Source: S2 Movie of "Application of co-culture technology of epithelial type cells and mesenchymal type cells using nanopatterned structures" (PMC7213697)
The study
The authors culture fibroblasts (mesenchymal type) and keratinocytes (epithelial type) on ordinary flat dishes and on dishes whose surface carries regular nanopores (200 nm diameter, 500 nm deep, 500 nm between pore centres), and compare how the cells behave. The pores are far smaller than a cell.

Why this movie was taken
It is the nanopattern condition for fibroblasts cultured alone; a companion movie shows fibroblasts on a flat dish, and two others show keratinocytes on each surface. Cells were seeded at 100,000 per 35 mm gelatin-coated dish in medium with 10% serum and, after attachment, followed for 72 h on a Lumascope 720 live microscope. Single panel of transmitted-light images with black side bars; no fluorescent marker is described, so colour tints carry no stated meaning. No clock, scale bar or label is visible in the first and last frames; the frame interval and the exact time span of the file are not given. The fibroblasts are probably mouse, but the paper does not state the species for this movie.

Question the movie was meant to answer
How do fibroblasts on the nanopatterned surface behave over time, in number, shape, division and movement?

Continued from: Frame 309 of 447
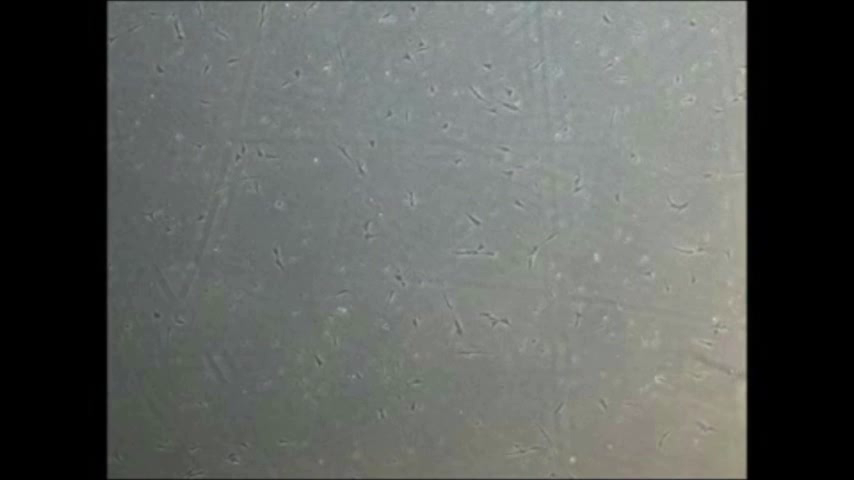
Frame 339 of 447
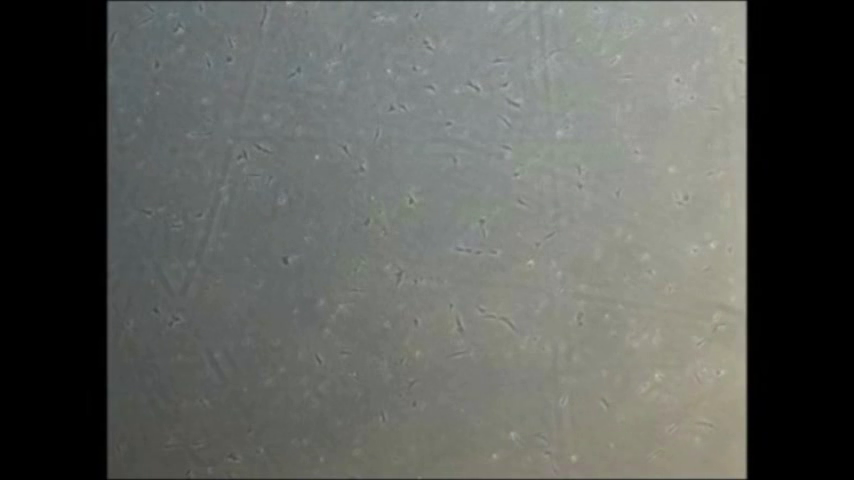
The fibroblasts swing toward retraction in the right half and left of centre. Right of centre, the lower cell of the long slanted pair rounds early into a bright body that persists while the upper one remains a slender spindle. Adhesion loss with cortical contraction fits; mitosis remains possible, but no daughters appear. Toward the right edge, the linked arc shortens and late on gives way to bright, compact bodies, and the curved cell above it also draws in.

Left of centre, the kinked upright profile gathers into one dark, compact body about midway. It came from two neighbours that had drawn together, so they may now be packed into one outline; it gives no sign of division. Extension continues below centre, where the branched star resolves late into a long slanted profile, probably as one axis wins over competing protrusions. At upper centre, long profiles shorten and separate.

The mottled patches toward the upper right enlarge and come to surround a few cells, which spindle retraction does not explain. Late on, every cell steps by the same small distance in a single frame, a shift of the dish rather than migration. Contrast softens after that, so number cannot be compared reliably; no common axis emerges.

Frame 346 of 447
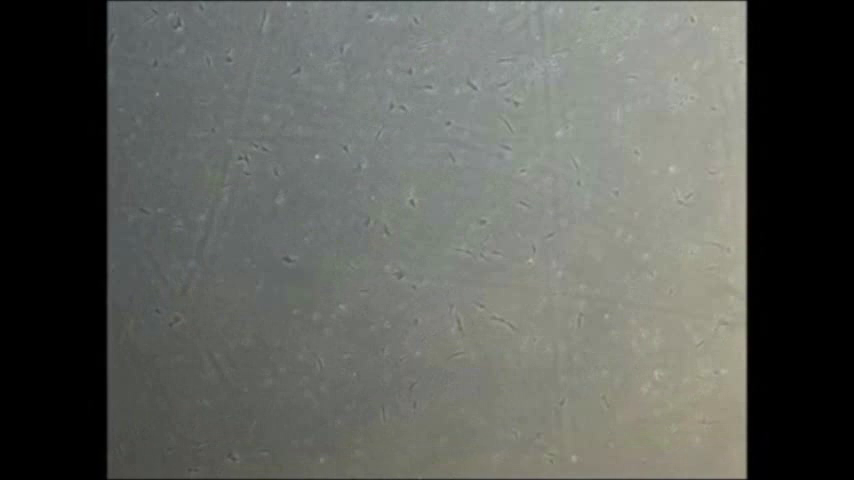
The fibroblasts swing back toward spreading, especially on the right, so the retraction just seen was reversible for some of them. Near the right edge, one of the bright, compact bodies gives way early to a slender, nearly sideways profile that persists. The other does not re-spread; it becomes a ragged, grainy body, more like blebbing or breaking up than recovery. Below and to the left, a refractile oval cell becomes a darker, flatter one, and above it a short two-lobed profile thins into an upright spindle. Renewed protrusion and integrin anchorage on the nanopores probably drive these extensions. The lobed profile's smoothing favours one cell re-extending over daughters separating.

Right of centre, the slanted spindle shortens as a separate upright profile appears between it and the bright body below. This fits two neighbours parting, although division cannot be excluded.

Contraction continues near the centre: an upright, tailed cell becomes compact, and an angular cell below centre-left draws in its upper arm. Left of centre, the dark compact body lengthens sideways without travelling, so it too can still spread. Neither density nor shared alignment clearly increases.

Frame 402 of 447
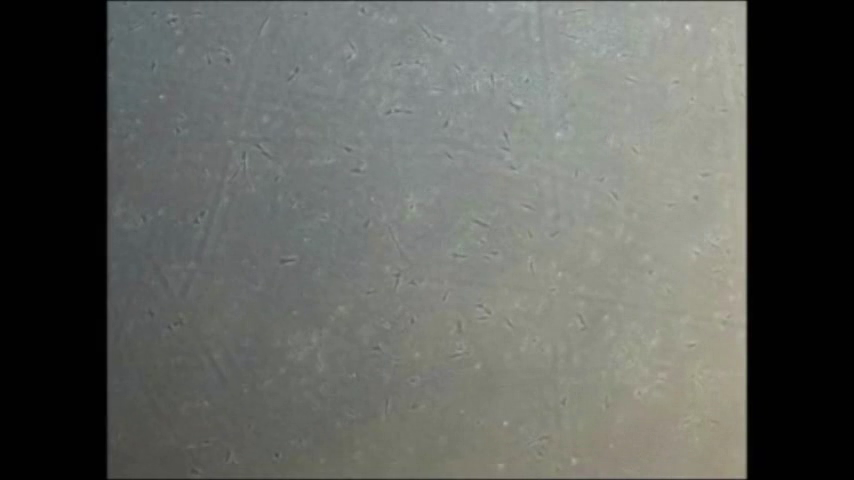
The fibroblasts keep exchanging spread and contracted states, and close contact between neighbours can look like division here. On the right, an upright spindle and a compact cell at its lower end are separate at the start. The spindle shortens until the two touch, swings to the side and then moves away, leaving the compact cell near where it was. This is two neighbours meeting and parting, one of the clearer cases of a cell relocating.

Near the right edge, the linked arc holds, then comes apart midway. One resulting cell stretches into a slanted spindle and recompacts, so its anchorage is brief. Below centre, the long slanted profile gives way to short ones, as released tension or lost contact would produce. Extension occurs elsewhere: near the centre a long, thin process forms in the second half, and in the upper left clustered short cells become upright and slanted spindles. The wedge-shaped cell left of centre stays in place.

The mottled texture spreads across the upper right until one patch is wider than a spindle is long, and more develops near upper centre and in the lower left. Very thin cells, debris or matrix, or a growing contaminant remain possible. It hides cell edges, so counts become unreliable. Long axes remain mixed, with no clear gain in density.

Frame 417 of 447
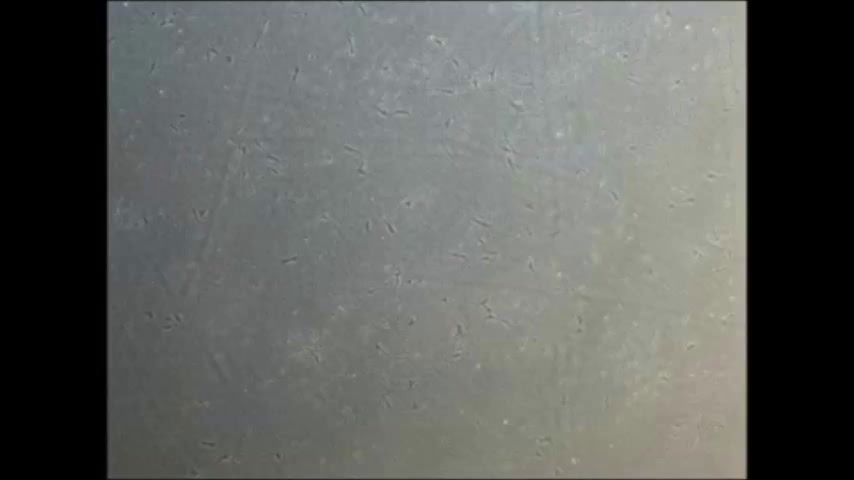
The fibroblasts are pulling in and parting from neighbours more than extending. Near the centre, the long, thin process that had just formed withdraws within a few frames, and a short, thicker spindle is left by its upper end, as if the far adhesions released and contractility drew the cell together. The chain at upper centre also loosens, and the upright spindle in the upper left gives way to shorter profiles.

In the lower left, a tight row of small cells resolves by mid-interval, as a sideways profile appears beneath it; late on, two short, parallel profiles lie beside a slanted one. Above them, a slanted body opens late into a V-shaped pair, but it already had two lobes when the interval began. With no rounding first, crowded neighbours re-spreading and separating explains both better than division.

Toward the right edge, a short cell becomes a slender sideways profile, so extension continues. The wedge-shaped cell left of centre only tilts slightly in place. Neither net growth nor common alignment is evident.

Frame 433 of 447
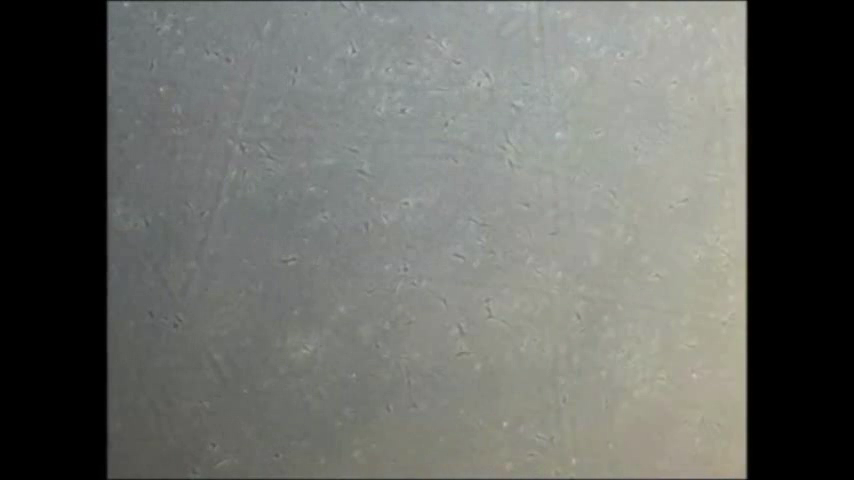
The fibroblasts are contracting in the upper and left parts of the field while others extend below the centre. At upper centre, the end-to-end chain collapses midway into separate compact, refractile bodies that persist, as adhesion release and cortical contraction would produce. Near the bottom left, a sideways cell also rounds up. The V-shaped pair in the left half comes apart, leaving one short profile at its site, so its brief pairing gives little support for division.

Below centre, a short upright cell rounds into a bright sphere for several frames and then flattens again as one cell, so this rounding was contraction, not a completed division. Close by, short profiles give way late to a long, thin upright process, and a nearby compact cell draws out into a shallow arc. Actin-driven protrusion, or neighbours meeting end to end, would explain both.

On the right, a bright round cell appears midway where none was distinct, then soon becomes a dark-centred, less refractile body. A loose cell settling and starting to attach fits best; a thin cell rounding for mitosis is possible, but no daughters appear. The wedge-shaped cell stays put, and neither density nor alignment clearly increases.

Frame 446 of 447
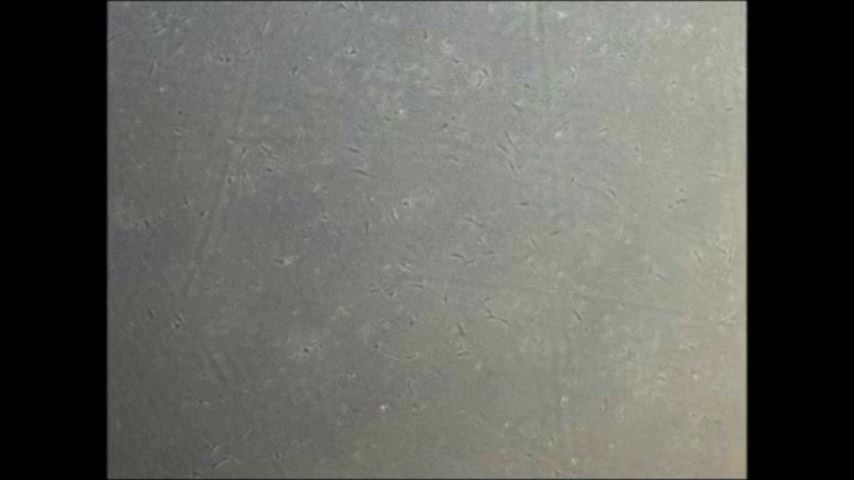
The fibroblasts end the movie still alternating between spreading and contraction. On the right, a compact cell draws out into a slanted spindle and slender profiles appear near the edge, while near the bottom left the cell that had rounded gives way to a slanted spindle. Renewed protrusion and anchorage on the nanopores probably drive this, so that rounding was brief.

Elsewhere adhesions seem to be letting go. The long-stationary wedge-shaped cell left of centre turns compact and refractile late in the interval without moving. Below centre, the thin upright process fades and a long shallow arc appears higher up. Beside the old process, the cell that rounded and re-spread a short while ago rounds again and stays bright. Rounding twice so soon, with one cell in between, favours unstable adhesion over mitosis.

Much of the surface still lacks distinct cells, although mottled texture now covers parts of it, and long axes stay mixed. Over the movie, the cells clearly reshape and move locally, but no division can be confirmed and no gain in number is measurable; fragmentary contrast could hide modest growth. Any difference from flat dishes needs the companion movie.

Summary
The fibroblasts behave as single mesenchymal cells on a nanoporous, gelatin-coated surface. Actin protrusion and integrin adhesion probably extend them, while actomyosin contraction and adhesion release pull them in; no molecule is labelled, so this mechanism comes from other work. With no clock, times are frame numbers. At frame 1 the cells are attached, sparse and partly polarised. By frame 17 many have elongated in place, and by frame 38 neighbours separate and rearrange. Extension and retraction then continue together: spreading is prominent around frames 115 and 183, retraction around frames 202 and 339. Some right-hand cells re-spread by frame 346, so rounding is often reversible. Chains and branched contacts form and break, as at upper centre between frames 279 and 307, without becoming a sheet. From about frame 282, patches of fine mottled texture appear, first in the upper right, and enlarge; they are unidentified. At frame 446 long axes are mixed, reshaping continues, and cell edges are harder to see.

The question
The movie answers partly. Shape is clearest: cells keep switching between spindle, branched and compact forms (frames 17–446). Movement is visible but mostly short-range, with pivoting, parting and some relocation (frames 38, 254, 346–402); without a time scale, speed is unknown. No division is established. Paired profiles near frames 132, 279 and 402 were each two cells already present, and cells that rounded briefly (frames 62–82, 136–150, 420–426) flattened again as one. In the flat-dish movie, by contrast, cells repeatedly round up for roughly 16 frames and separate into two daughters, so division of that kind is readily visible there; the nanopattern image is fainter, so some could be missed. Number shows no measurable gain between frames 1 and 446, and late contrast is too poor to exclude modest growth or loss. The flat-dish field also starts several times denser, so the pores cannot be credited with the difference from these two movies alone.

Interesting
1. Rounding is often reversible and does not lead to visible division here. Adhesions on the pores may be small or short-lived, so contraction easily overcomes them. Neural stem cells on pores of the same dimensions formed fewer focal adhesions (PMC5638797), and embryo fibroblasts on sub-micrometre adhesive squares did not mature theirs (PMC3181263). I am fairly sure of the reversals, but unsure of the cause. Live paxillin and actin imaging on both surfaces, with mild myosin inhibition, would test it.

2. Some cells stay put while neighbours remodel. The dark compact cell left of centre did not move for about 200 frames, then turned refractile near frame 205 and did not flatten again. It could have been quiescent or senescent and then died or lost adhesion. I am confident of the sequence, not of the cause. Viability, senescence and cell-cycle reporters would separate these.

3. Open space and serum bring no evident rise in density. Limited adhesion signalling might slow cell-cycle entry, or low seeding and death might explain it. The late mottled patches matter too: very thin cells, debris or matrix, or contamination could each affect growth. My confidence is low because counts are unreliable. Nuclear counts, EdU labelling and death staining at matched density, with a culture sterility check, would decide.

